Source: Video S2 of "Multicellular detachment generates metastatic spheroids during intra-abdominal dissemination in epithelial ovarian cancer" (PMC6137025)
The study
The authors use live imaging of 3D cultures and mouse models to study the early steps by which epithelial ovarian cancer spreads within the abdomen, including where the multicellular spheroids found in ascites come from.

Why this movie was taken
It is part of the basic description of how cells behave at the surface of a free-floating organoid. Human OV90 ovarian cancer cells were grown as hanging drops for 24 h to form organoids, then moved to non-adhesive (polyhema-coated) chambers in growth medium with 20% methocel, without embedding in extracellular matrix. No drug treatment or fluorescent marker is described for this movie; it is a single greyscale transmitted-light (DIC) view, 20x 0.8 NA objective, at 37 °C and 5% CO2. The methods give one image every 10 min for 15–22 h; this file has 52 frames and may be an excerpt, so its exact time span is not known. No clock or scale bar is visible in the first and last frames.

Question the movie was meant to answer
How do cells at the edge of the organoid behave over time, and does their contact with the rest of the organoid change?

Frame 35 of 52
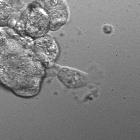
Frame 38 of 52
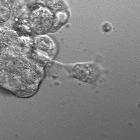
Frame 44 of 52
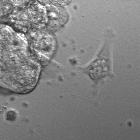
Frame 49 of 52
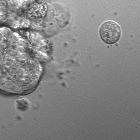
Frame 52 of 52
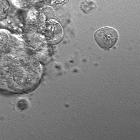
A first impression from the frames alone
The leading tip stays nearly fixed while the cell body is drawn up to it, as if held at one discrete anchor. Seen: at 43-44 the cell sends a long extension sideways past the dome. At 46 and 47 the tip is still at about the same place while the granular body moves steadily toward it, and the sphere at 49 sits where the tip had been. Inference: this is extension, anchorage, then hauling of the body and release of the rear, so the tip carries load. Free swimming or drift would move tip and body together. It is stronger evidence for traction than the cell's shape, and it is unexpected on polyhema with no added matrix.

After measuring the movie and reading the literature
Escaping cancer cell holds on at both ends
In one movie, one ovarian cancer cell leaving a clump kept both its front and rear tips in place while its body moved forward, then let go behind and rounded up near the front tip, which looks like crawling on a surface meant to be non-stick, though the surface contact itself was not tested.

The tests that would prove a grip on the floor (z-stack, force readout, coating control) cannot be run on these files. What follows is one cell in one of six movies.

After its stalk to the organoid parted, this OV90 cell moved more like a crawling cell than a drifting one, but not from a single front anchor. At frames 41-44 it is flat and many-cornered. Its front advances until about 44. At 44-47 the front tip stays near (111,29), changing by about 1.3 px, while the centre of the granular body moves about 13 px toward it. The spot is 18-23 robust SD above background at 45-47, weaker at 44. Dome drift is too small to explain this. Equally good chance matches on empty background occur in about 0.5% of trials; position alone would not convince, and one long-step match puts the tip 4 px off.

The rear tip is as fixed, near (94-95, 91-93) from 43 to 47, and its neck grows from 10 to 20 px before it vanishes at 48. A side corner is held at 43-44 and lost at 45. The rear of the body hardly moves before 45, so the first step is forward flow or stretching; only 45-47 moves the whole body. At 48 the cell is a sphere about 5 px from the front site and 60 px from the rear one. That 19 px jump is as likely contraction as hauling.

Hauling of the body to a tip appears in 0 of 5 other movies. Fixed tips appear in one, Video S1, where the left tip keeps its place with the background pattern for frames 1-28. S3-S6 and Fig S2 show round cells or clusters. I looked for marks under the grip sites: S2 has none, and S1 is suggestive but not above chance.

The paper prints this cell in Fig 1c with its stalk and does not mention gripping or crawling. The nearest work, on fibroblasts lacking the WAVE complex, shows tip anchorage and body pulling on collagen. Rounding after partial loss of adhesion is known in HeLa cells, and spreading on thin PHEMA in muscle cells.

What remains new is the setting: a known kind of movement in one cell on a surface meant to prevent it. It cautions that this event may not be free shedding; it says nothing about how common that is.

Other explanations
1. One discrete front anchor, as first proposed: rejected as worded; the tail is fixed just as tightly at 43-47. That the front grip outlasts the rear fits, but the tip is hidden by the sphere from 48. 
2. Contraction on losing adhesion, or at mitotic entry, rather than hauling: about 55% for the 47-48 jump, the largest single move (19 px). It does not account for movement of the body rear at 45-47 while both tips hold. S2 has no caspase marker; the paper scores 84-89% of single leaving cells as dying. 
3. Cytoplasm shifting inside a suspended cell whose ends are held only by viscous methocel: about 15%. The first step, 44-45, does look like forward flow, the body rear hardly moving. Two ends fixed to 1-2 px argue against free suspension. 
4. Tips caught on an unseen strand or debris: about 15%; nothing is seen at the S2 sites before arrival. 
5. Drift, focus or matching artefact: under 5%.

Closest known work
Nearest: PMC7407199 (opened). Nckap1-null mouse fibroblasts extend a pseudopod-like extension, anchor at its tip and pull the large body along over collagen. Same sequence; there the matrix is known and the adhesions are imaged. Left as new here: only the setting, one OV90 cell leaving an organoid over polyhema with no added matrix.
PMC6137025 (source, opened): same cell, shown as detachment with a stalk.
PMC10165398 (opened): partial loss of adhesion makes HeLa cells round up by contraction, leaving retraction fibres. Like frames 47-49; enzyme-induced, no crawling.
PMC4669003 (opened): muscle cells spread more on thin PHEMA brushes, through fibronectin. Grafted brushes, not a cast coat.
PMC9977464 (opened): ovarian spheroids, OV90 among the lines, make matrix after detaching; single detached cells had less FN1, which counts against cell-made fibronectin here.
PMC3938721 (opened): single cells leave ovarian spheroids, in collagen.
Eight searches (31-33 and the passages opened) gave no report of OV90 cells crawling off an organoid on polyhema; the search covers only open titles and abstracts.

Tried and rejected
Idea that tips dock on pre-existing marks on the floor: in S1 the background carries many fixed ring marks and tips seem to sit on some of them, but scores at the left and top sites before arrival or after departure are not clearly above background (top before 81st percentile; left after 78th; top after 97th, partly a bright patch), and autocorrelation shows no strong regular array (side peaks 0.16). A lead only. In S2 no mark at tip or tail; the side-corner site scores 99.5th percentile at 48-52, but weakly (2.1 against 1.9 at the 95th) and debris crosses it at 51.
Tail remnant after 48: none (z -0.8 to 0.7). Contour extents leak into debris at 46 and 48-52. S1 top-tip and nucleus matches were too poor (NCC about 0.3-0.8), and the S1 top-tip signal drops out at 8-9 and 23, so it is not claimed as fixed. Debris near the dome in S2 is poor proof of a floor (one wrong match at 48). No speed in µm.

